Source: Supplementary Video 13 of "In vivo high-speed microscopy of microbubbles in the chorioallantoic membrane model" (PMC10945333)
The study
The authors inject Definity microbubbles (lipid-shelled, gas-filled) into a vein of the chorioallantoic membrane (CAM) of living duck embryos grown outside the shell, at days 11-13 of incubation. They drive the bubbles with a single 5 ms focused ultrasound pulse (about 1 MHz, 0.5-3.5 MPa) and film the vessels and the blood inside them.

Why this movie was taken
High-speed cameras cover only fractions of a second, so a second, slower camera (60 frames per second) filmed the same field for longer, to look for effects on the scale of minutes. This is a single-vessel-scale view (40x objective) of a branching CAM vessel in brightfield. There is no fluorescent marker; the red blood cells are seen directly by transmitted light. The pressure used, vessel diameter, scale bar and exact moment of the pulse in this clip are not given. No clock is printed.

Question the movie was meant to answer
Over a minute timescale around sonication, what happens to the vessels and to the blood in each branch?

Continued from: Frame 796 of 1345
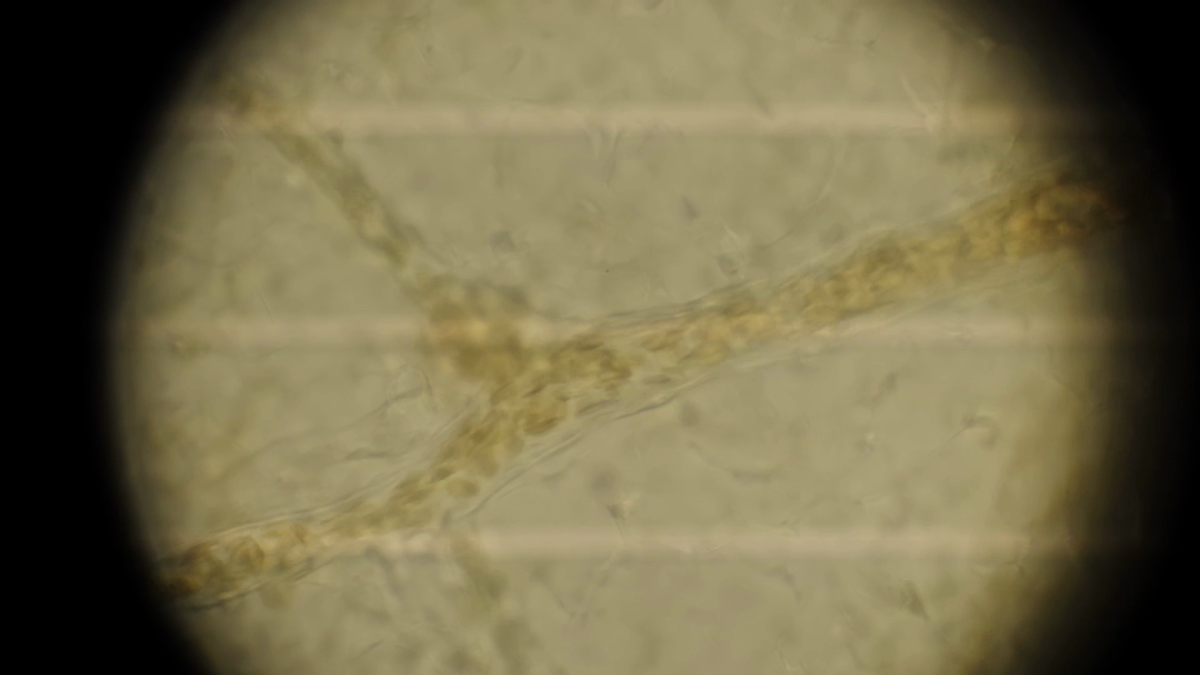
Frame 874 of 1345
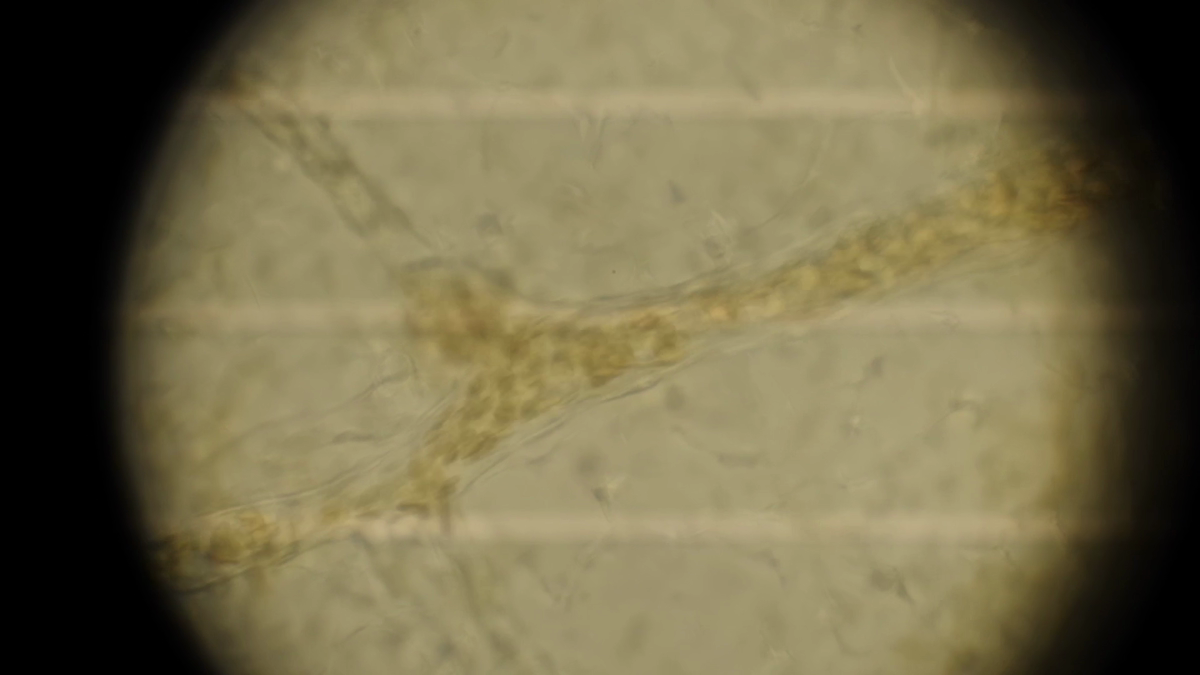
The lower branch now shows itself as an active partner in sharing out red cells, although the direction of flow is still unresolved. Over about 1.3 s (at 60 frames per second), cells from the junction repeatedly form a dense group that ends at or bends toward the branch mouth, and around mid-interval a dark strand appears to run from that group into the branch. Beyond the mouth, the main vessel's limb is looser, with plasma before the next packed cells. Either the branch draws off cells from a stream leaving the junction, or it adds cells to one heading there; both would explain this limb's recurring dilution.

The upper branch loses its continuous column again, leaving plasma next to the junction, so last interval's refill was temporary. Its walls have stopped closing and may even have opened slightly, while the limb beside the lower branch is near its narrowest, a little over a third below its starting width. The stationary mass at the junction broadens as moving cells run past its edge into the main stream. Its persistence next to a poorly filled branch fits held cells better than cells merely slowing as they pass. No red cells pool in the open stroma, and no ultrasound pulse is evident.

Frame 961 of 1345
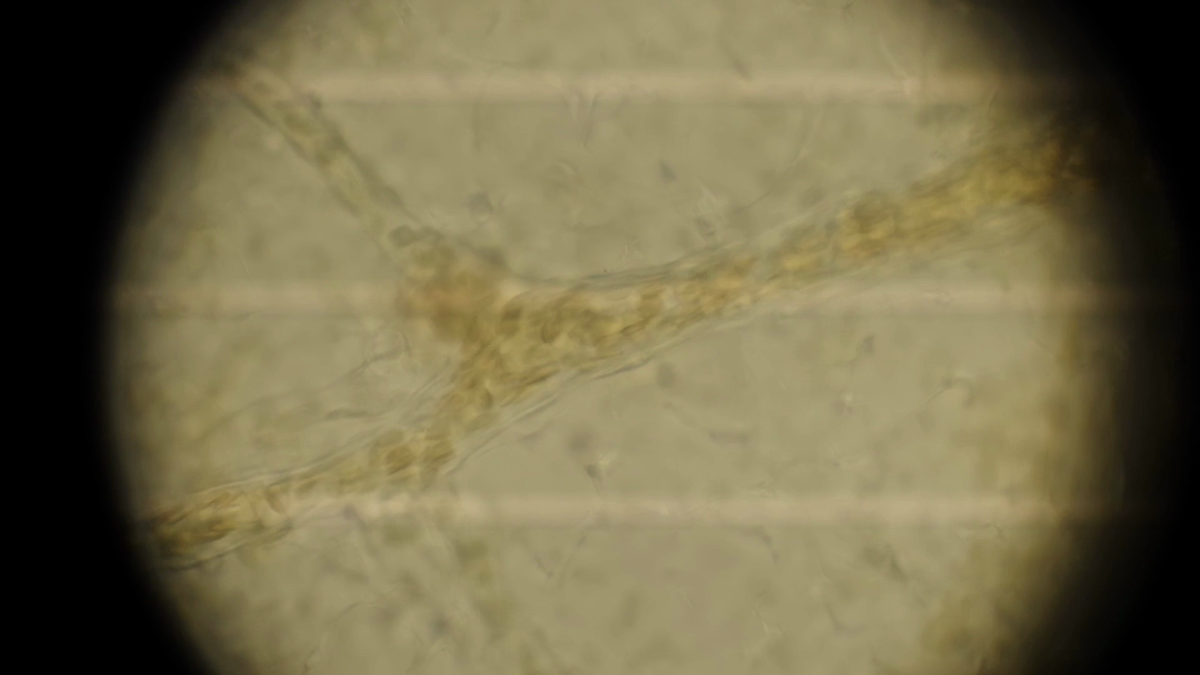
The circulation keeps remixing cells and plasma over about 1.5 s (at 60 frames per second), and the limb beside the lower branch goes through another full swing. Its red cells join into a strand running from the junction, break into a separate cluster beside the branch mouth with plasma on both sides, then rejoin into the present strand, which leaves plasma along the walls. Uneven cell sharing at the branch points could do this, and so could heartbeat-driven changes, because avian embryo hearts beat several times a second and the samples are too widely spaced to separate the two.

The upper branch again fills down to the junction, but a small group of cells at its mouth now also stays in place, beside the larger stationary mass. Retention is therefore extending into the passage that still feeds or drains this branch, and moving cells have to squeeze past. The opposite limb's column breaks briefly and refills. Cell groups also change in the lower branch, supporting continued perfusion.

The vessels hold their reduced width, about a third below the start in the upper branch and slightly more beside the lower branch. Flow direction is still unresolved, no red cells pool in the open stroma, and no ultrasound pulse is recognisable.

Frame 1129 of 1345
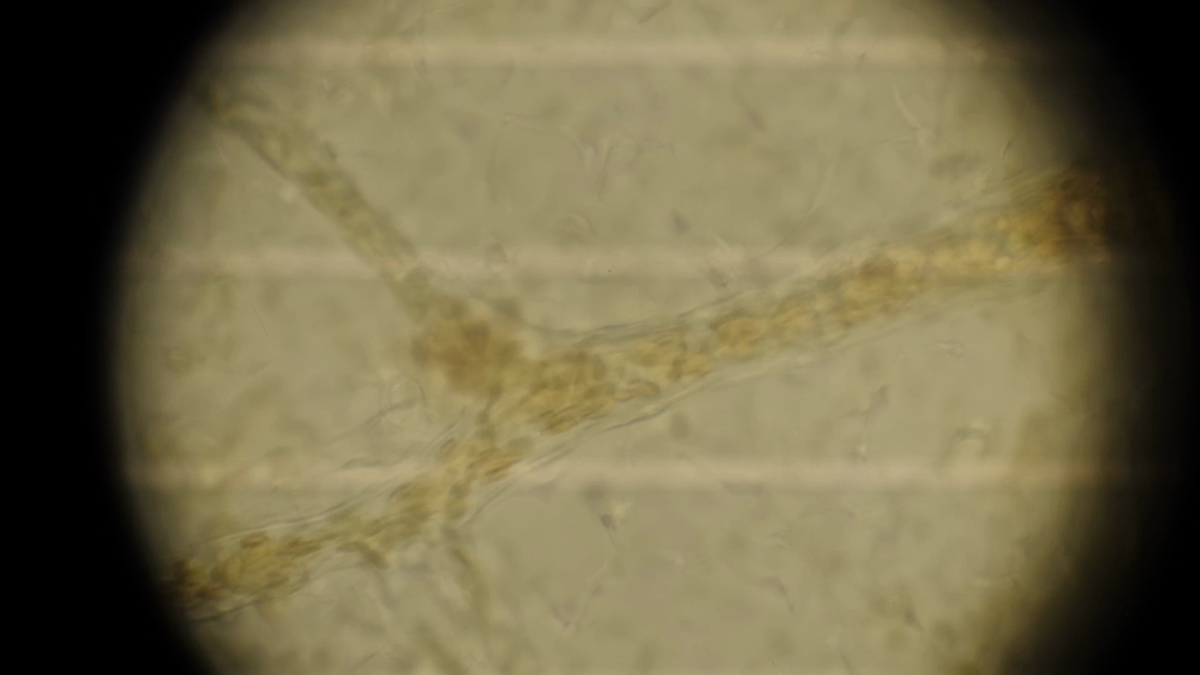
Red cells in the upper branch now travel slowly enough to show their direction: they move away from the junction. Over about 2.8 s (at 60 frames per second), single dark cells and small groups in mid-interval step outward by a little under one cell length every 0.05 s. The branch is therefore a daughter vessel fed from the junction, and its column reaches the junction in nearly every sample without the emptying seen earlier.

The stationary mass thus lies at this branch's inlet. It becomes compact and rounded late in the interval and is now partly set off from the main stream by plasma, while cells squeeze past a second held group at the mouth. In channel models of diverging junctions, red cells linger at the apex between daughter branches (PMC11480766); here some seem to stay, as an aggregate or as blood trapped in or beside the wall. Either could hinder entry to the branch.

The limb beside the lower branch still alternates between clumps and a loose strand, and its lumen reopens by about a tenth. Cells line up from this limb into the lower branch mouth, supporting exchange there, with direction in the main vessel unresolved. No red cells pool in the open stroma.

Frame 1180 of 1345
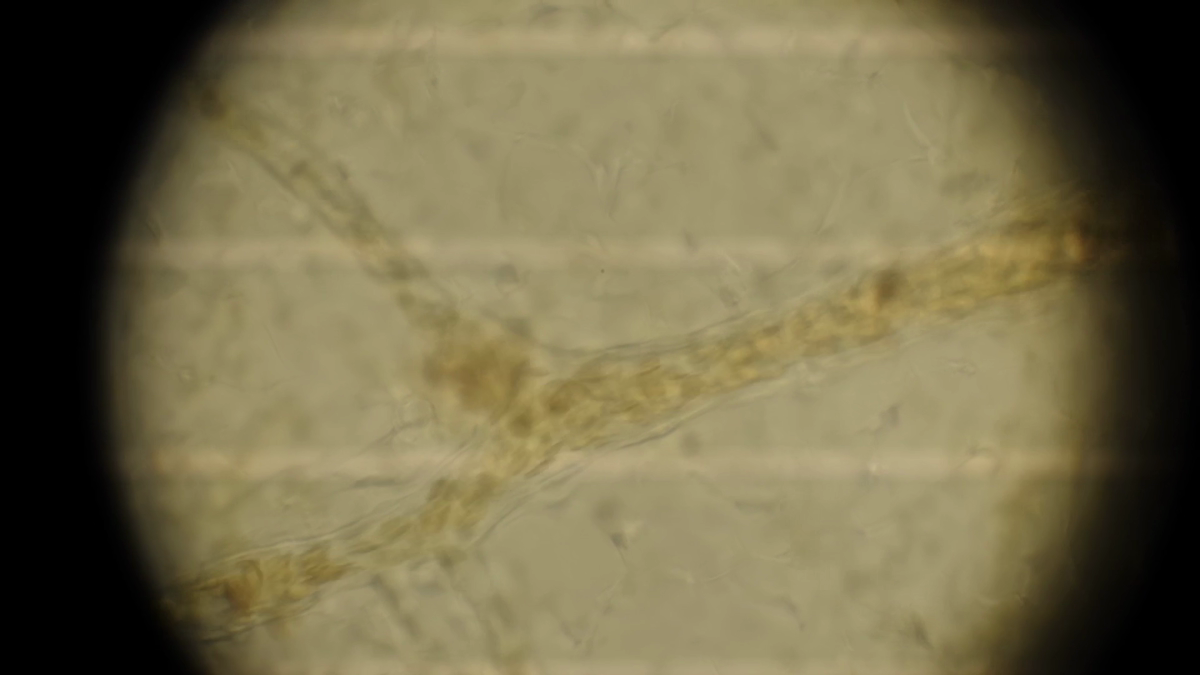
The embryo keeps every branch perfused through this brief interval, about 0.85 s at 60 frames per second, but the held cells at the upper branch's inlet now take up more of the junction. The plasma that partly separated the crowd from the main stream gives way to a bridge of moving cells, while the dark mass itself broadens and tightens without leaving its place. Blood still gets past it: the upper branch carries looser groups than before but does not empty.

The limb beside the lower branch breaks into clumps and rejoins. Its packed cells farther along rearrange between samples, so they are moving, not lodged, and its walls continue to part slightly. The upper branch stays about a third narrower than at the start. The opposite limb's plasma gaps near the junction fill, and its column is now nearly continuous.

In that limb, a dark cell-sized patch near one wall has kept the same site, relative to the tissue, since the first frame, though passing cells sometimes hide it. It is probably an adherent cell or a feature in or over the wall, present before any change seen here. No red cells pool in the open stroma, and no ultrasound pulse is recognisable.

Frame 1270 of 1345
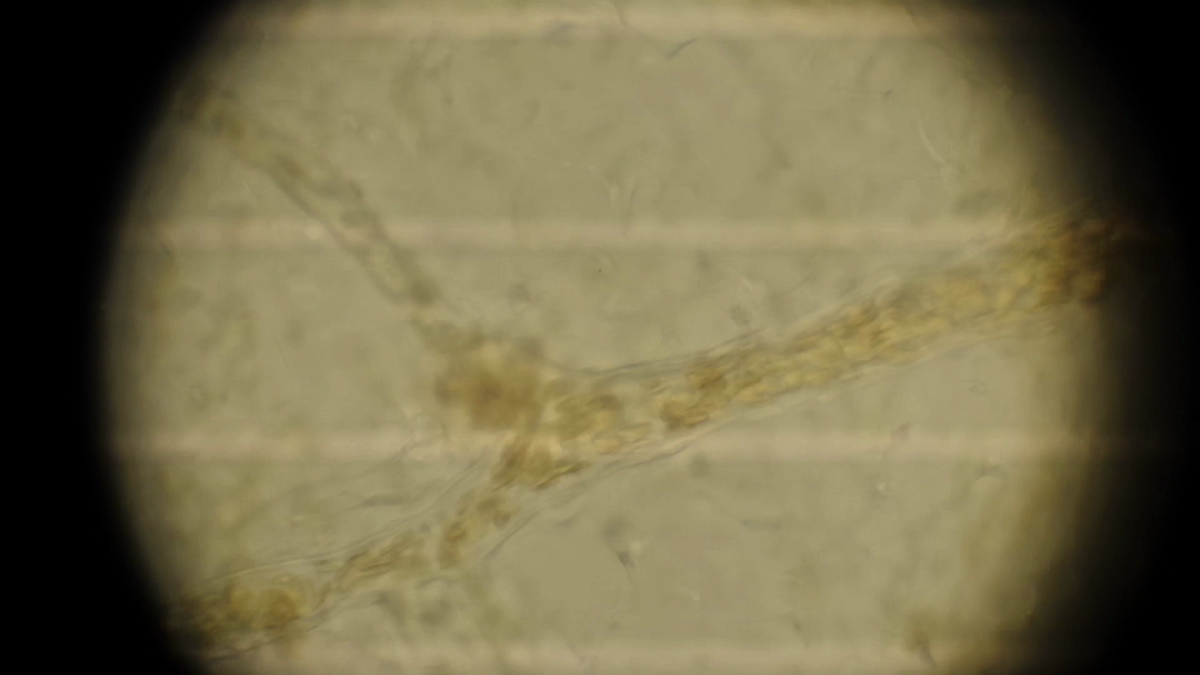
The embryo still perfuses the main vessel and all its branches over this 1.5 s (at 60 frames per second), with moving blood taking changing routes around a fixed mass at the junction. A strand of cells first joins the crowd's edge to the limb beside the lower branch while plasma separates it from the opposite limb. Cells then bridge to the opposite limb too, and now the strand toward the lower-branch limb is dense again. Behind these moving cells the dark mass keeps its place and outline, so the changing connections show flow alongside it, not exchange through it.

Its blur suggests that it lies above or below the focal plane, and overlapping cells there would absorb more light. That fits an aggregate partly filling the branch inlet, but also red cells that have leaked into the wall or the tissue beside it. The upper branch stays loosely filled with no further narrowing, so fewer cells are entering it, and the limb beside the lower branch has reopened a little more.

The dark patch near the opposite limb's wall is faint now as packed cells pass over it. No red cells pool in the open stroma, no ultrasound pulse is recognisable, and direction in the main vessel is unsettled.

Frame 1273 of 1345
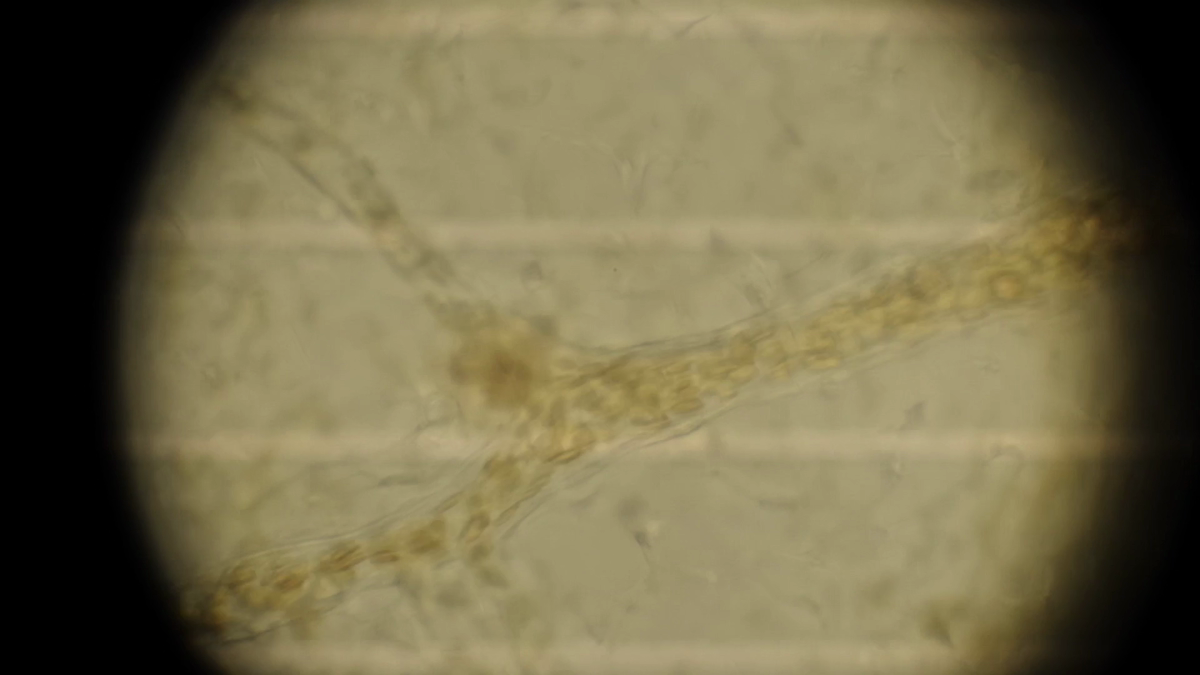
The blood remixes remarkably fast here: within about 0.05 s (at 60 frames per second), the limb beside the lower branch trades its loose strand for a row of separate oval red cells with plasma along the walls. In the opposite limb, a plasma gap near the junction fills with evenly packed cells. Many cells now look crisp, perhaps because flow has briefly slowed within a heartbeat, though a small focus change would do the same. The junction's dark mass stays in place while this happens beside it, which again separates held cells from flowing ones, and the upper branch keeps its sparse groups.

Since the packing can change completely within three frames, cells in the main vessel must be moving fast, and slower swings between strand and clumps cannot be timed from widely spaced samples.

Vessels, fibres and the lit field's edge jolt together, pointing at least partly to camera or optical movement rather than vessel contraction. An ultrasound push cannot be excluded, but the vessel widths do not change with the jolt.

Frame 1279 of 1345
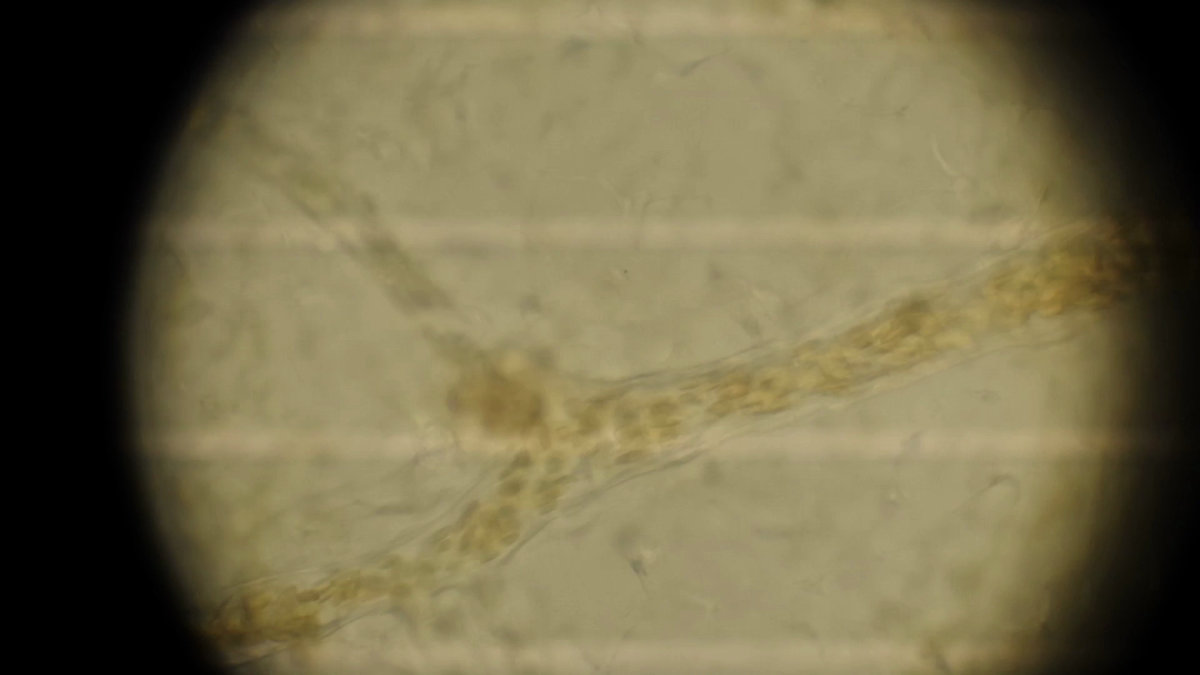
Blood in the main vessel keeps turning over within about 0.1 s (at 60 frames per second), with cells regrouping rather than stopping. In the limb beside the lower branch, the row of oval red cells first bunches near the branch mouth, leaving mostly plasma toward the junction; scattered single cells then occupy that gap, with a looser cluster behind them. In the opposite limb, plasma pockets open near the junction while cells stay packed farther along. Direction in these limbs stays unresolved.

The junction's dark mass keeps its place while moving cells touch it from both limbs. In the upper branch, cells now form a longer smudge toward the junction, but its near wall also blurs while the main vessel stays fairly sharp, so this branch has probably shifted slightly in depth; I would not read this as a real change in filling. The vessels, stroma and lit field are still being jolted, so small apparent changes here are not evidence of a vessel response. No new narrowing or pooled red cells appear.

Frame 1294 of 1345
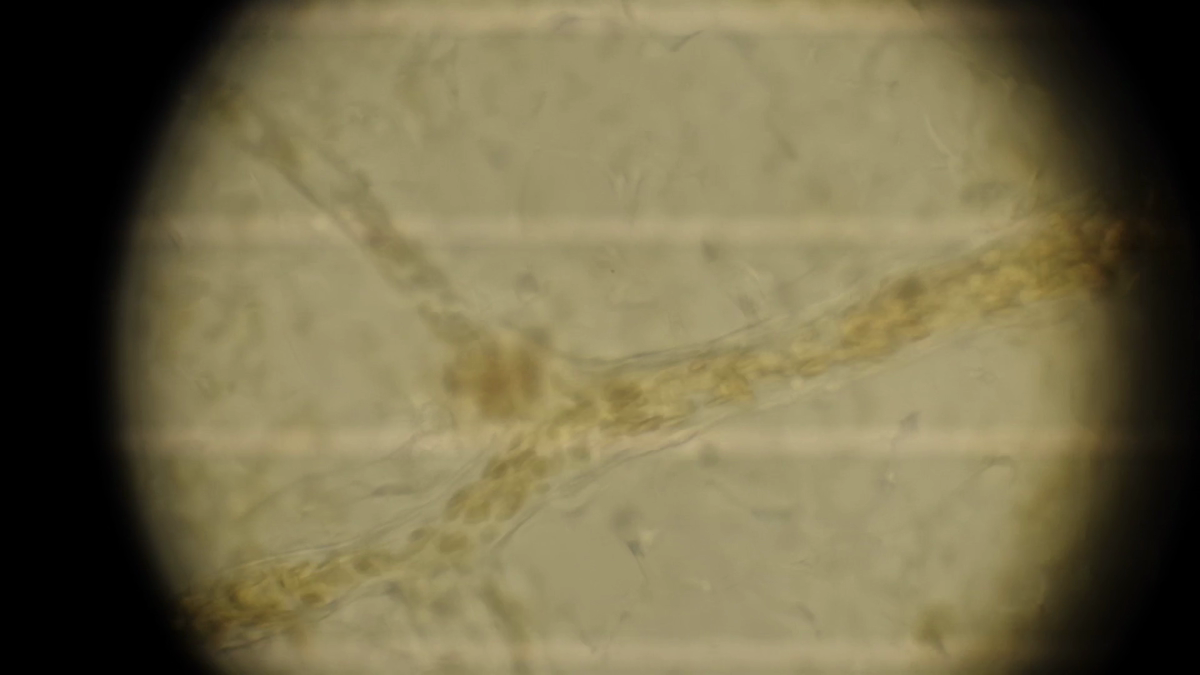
The membrane's blood cells keep turning over in the main vessel and branches within about 0.25 s (at 60 frames per second). In the upper branch, separate cells and short groups with plasma between them give way to a fuller column. Its walls became crisp again early on, supporting my reading that the preceding smudge was a small focus shift. In the limb beside the lower branch, a strand breaks up and cells regroup into the present loose row of ovals near the junction. A darker strand then appears inside the lower branch, so it still carries blood, but no cell can be followed in or out.

Two things do not turn over. The dark mass at the upper branch's inlet stays put, and so does the dark patch near the opposite limb's wall, which moves only with the membrane while neighbouring cells are replaced. The patch is probably an adherent cell or something in or over the wall; it does not obstruct flow. The mass is far larger and lies where blood enters the upper branch, so it could. The vessels remain narrower than at the start, no red cells pool in the open stroma, and no ultrasound pulse is recognisable.

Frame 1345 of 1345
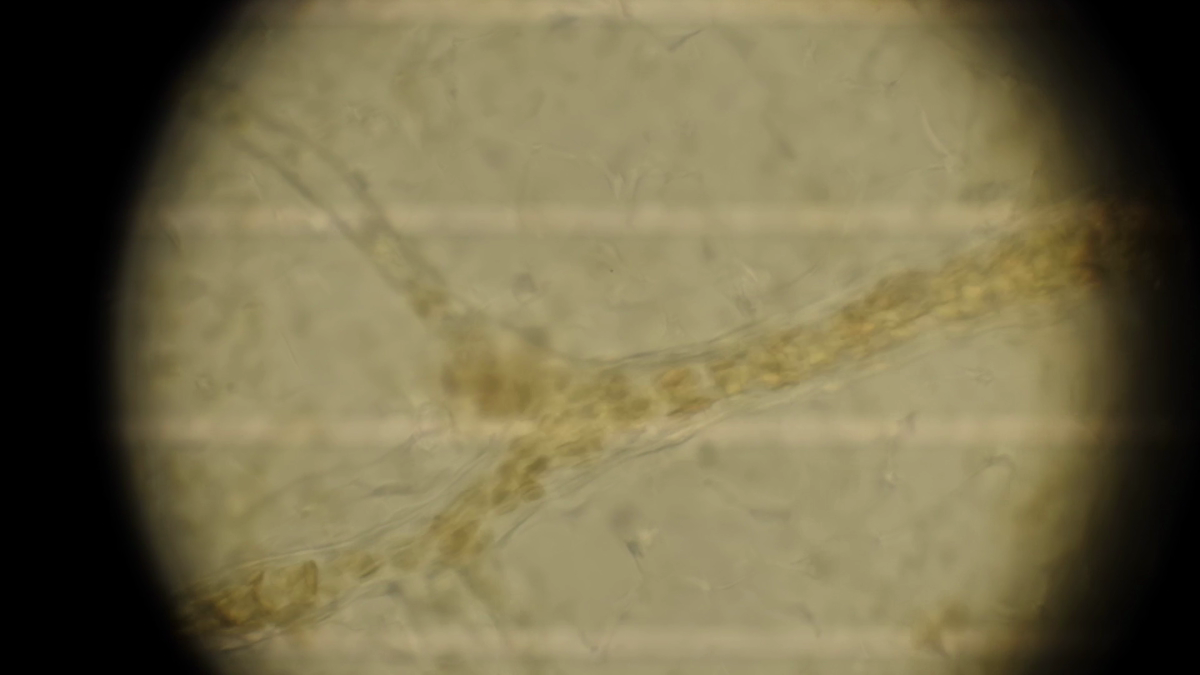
Flow in the upper branch now slows almost to a stop, and its lumen clears of red cells, while the main vessel beside it keeps flowing. Early in this 0.85 s (at 60 frames per second) a dark group of cells creeps outward, away from the junction, at only about a quarter of a cell length per 0.05 s, roughly a third of the outward speed measured a few seconds earlier. Few cells follow it. By the end the branch holds mostly plasma, with a small clump near its inlet, and is emptier than at any earlier time. Its walls stay open and no narrower than before, so the branch has lost its supply rather than closed.

The stationary mass at its inlet is at its largest, which makes blocked entry a plausible cause; a rise in resistance farther along the branch, outside the field, would also slow it. In both limbs of the main vessel the cells are still replaced between samples, and the lower branch still flickers with passing cells, so the loss is selective.

The limb beside the lower branch has reopened to about a fifth below its starting width. The patch on the opposite limb's wall stays fixed as cells pass. No red cells pool in the open stroma; the pulse time remains unknown.

